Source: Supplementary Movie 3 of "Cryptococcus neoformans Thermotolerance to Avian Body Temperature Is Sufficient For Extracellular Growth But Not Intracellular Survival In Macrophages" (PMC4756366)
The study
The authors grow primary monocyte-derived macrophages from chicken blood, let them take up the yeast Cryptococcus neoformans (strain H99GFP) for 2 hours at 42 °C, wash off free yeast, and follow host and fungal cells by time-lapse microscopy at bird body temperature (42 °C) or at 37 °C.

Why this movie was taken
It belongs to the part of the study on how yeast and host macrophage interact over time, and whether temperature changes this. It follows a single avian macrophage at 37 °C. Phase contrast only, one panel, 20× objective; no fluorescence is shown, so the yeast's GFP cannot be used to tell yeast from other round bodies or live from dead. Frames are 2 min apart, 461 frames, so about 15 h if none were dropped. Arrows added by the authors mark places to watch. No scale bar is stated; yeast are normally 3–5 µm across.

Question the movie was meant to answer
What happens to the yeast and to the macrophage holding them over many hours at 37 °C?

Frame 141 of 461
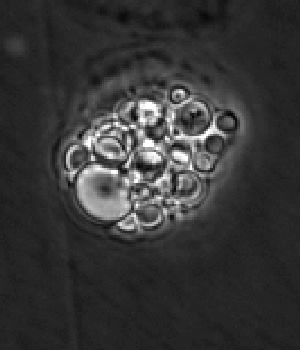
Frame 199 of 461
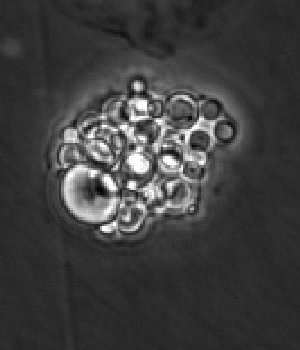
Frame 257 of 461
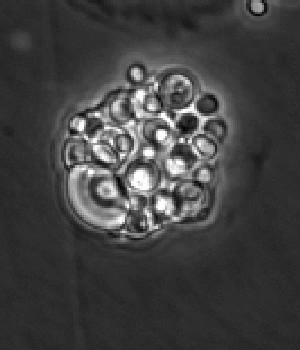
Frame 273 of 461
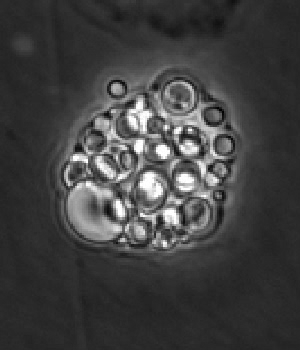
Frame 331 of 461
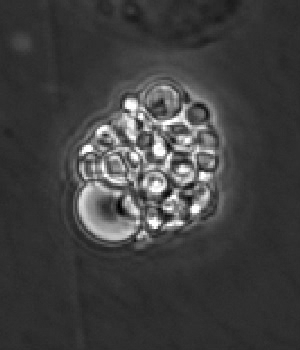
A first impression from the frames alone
The second release may be a yeast budding outward through the host margin, followed by a second bud-like body at the same place. Frames: a nub appears on a bright marginal body in the frame 176-185 range, enlarges through frames 198 and 211, becomes a sphere, and stands clear by frame 261-263 while bright material stays behind. A second small body then rises at nearly the same place by frame 290 and brightens and enlarges to frame 342. Established: Cryptococcus divides by budding. Inference: steady enlargement at a fixed contact, then a repeat at the same site, fits one retained mother making successive daughters into or through the host surface. The daughter would leave without its mother being expelled, which differs from whole-phagosome vomocytosis but would be scored the same way. Slow extrusion of two separate yeasts, or host blebs, would look similar.

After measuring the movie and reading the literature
Released yeast first grew at the margin
In one of three releases from a single chicken macrophage, the body the authors marked as an expelled yeast first appeared as a tiny knob at the cell edge and swelled like a growing bud for about an hour before coming free; a second body at the same place showed no clear growth.

Cryptococcus can leave a living macrophage without killing it, an exit called vomocytosis. The authors offer this movie as three such exits from one chicken macrophage at 37 C. The question was whether the second is instead a bud that grew outward and came away.

The deciding tests, a wall dye, a membrane dye and GFP, are absent, so the origin of the body and its passage through the host surface remain untested. What can be measured is size. In 1 of the 3 releases, the body was not a full-sized cell that slid out. At frame 177 it is a speck above a bright body at the margin; by frame 184 it is a small sphere on a neck. Its radius rises from 2.5 to 5.7 pixels by frame 212 (rho 0.95), and its width from 5 to 11-12. It then shows no trend, with noisy fits, until the macrophage rounds up between frames 256 and 257 and it comes free at 6.15 pixels. A finished walled cell emerging from cover should show a broad cap; this nub was taller than wide. The third release is full-sized in its first visible frame, and the first involves bodies already full-sized inside.

Some measurements weaken this. Brightness rises together with radius, growth pauses and dips, attached fits run below the free size, and another compartment hides the contact with the presumed mother from frame 226. I put growth as a yeast bud at 0.7.

The rest of the first reader's account is weaker. The second bud-like body is near full radius when first measurable, about frame 284, and changes little and unevenly to frame 342, so growth is seen in 1 of 2 bodies at this site. Successive daughters from one mother are not shown. The presumed mother came to lie at the margin after the first release near frame 134 and may already have been exposed, in which case this is ordinary budding at the surface. A daughter leaving a mother that stays inside therefore gets 0.33-0.35.

The paper shows sequential budding inside macrophages (Fig. 3b,c) and vomocytosis (Fig. 4), but the passages read do not join them. Six searches and four related papers opened by keyword gave no such case, and none of four other movies repeats it in sampled frames. What is new is one measured event, with an uncertain clock of 2 or 3 min per frame, joining two known processes. It does not show how often a release scored as vomocytosis starts this way.

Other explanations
(1) Mother already exposed at, or lying on, the surface, so this is ordinary budding of an attached yeast: the site became the margin after the first release near f134 and the nub stands clear of it from the start; not excluded; about 0.35, within the 0.7 for budding. (2) Slow extrusion of a finished yeast: against, radius and width double and the nub is taller than wide on a neck, and the third release is full-sized when first seen. I compared with the geometric chord only and ran no image simulation of emergence; about 0.12. (3) Host bleb or swelling vesicle: can grow and detach; against, strong refractility and stable R for 13 frames when free; not testable without dye; about 0.12. (4) Change of focus or contrast: brightness does rise with radius, but both edge and ring grow and a separate neck appears; about 0.06. Body 2 is best read as a nearly full-sized sphere pushed up to the margin; growth hidden in f258-284 is not excluded.

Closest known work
Nearest, opened: PMC4756366 (the source). Same: this very movie, vomocytosis, and sequential budding of a single mother inside avian macrophages at 37 C. Differs: the two are not linked in the passages read. What is left as new is only that 1 of 3 marked releases was preceded by bud-like growth at the margin. Others opened by keyword: PMC2920849 (phagosome emptying by its abstract; no match for budding, daughter or mother), PMC11050866 (old versus young cells and vomocytosis, 2 h imaging, intracellular replication not assessed), PMC10019626 (vomocytosis from dendritic cells; no match), PMC1988836 (cell-to-cell spread and extrusion; no match). A missing keyword does not show that their movies lack it. Search openings only: PMC3430864 (Candida albicans expulsion), PMC5900056 (release from Dictyostelium). Six searches of openly licensed titles and abstracts found no report of a daughter released with its mother kept.

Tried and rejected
Backward tracking of body 2 jumped to the mother before f298; those fits were dropped and replaced by hand-seeded ones. Fits of body 1 at f175-176 locked onto the mother and were excluded; with them included rho is 0.65 rather than 0.95. Fits of the third release at f379-381 are inflated by a neighbour. Successive daughters at one site: not supported. Not done: image simulation of an emerging sphere, size tracking of the first release, measurement in the other movies, testing with GFP or dyes (not available in this movie). No tool calls were left to add these.

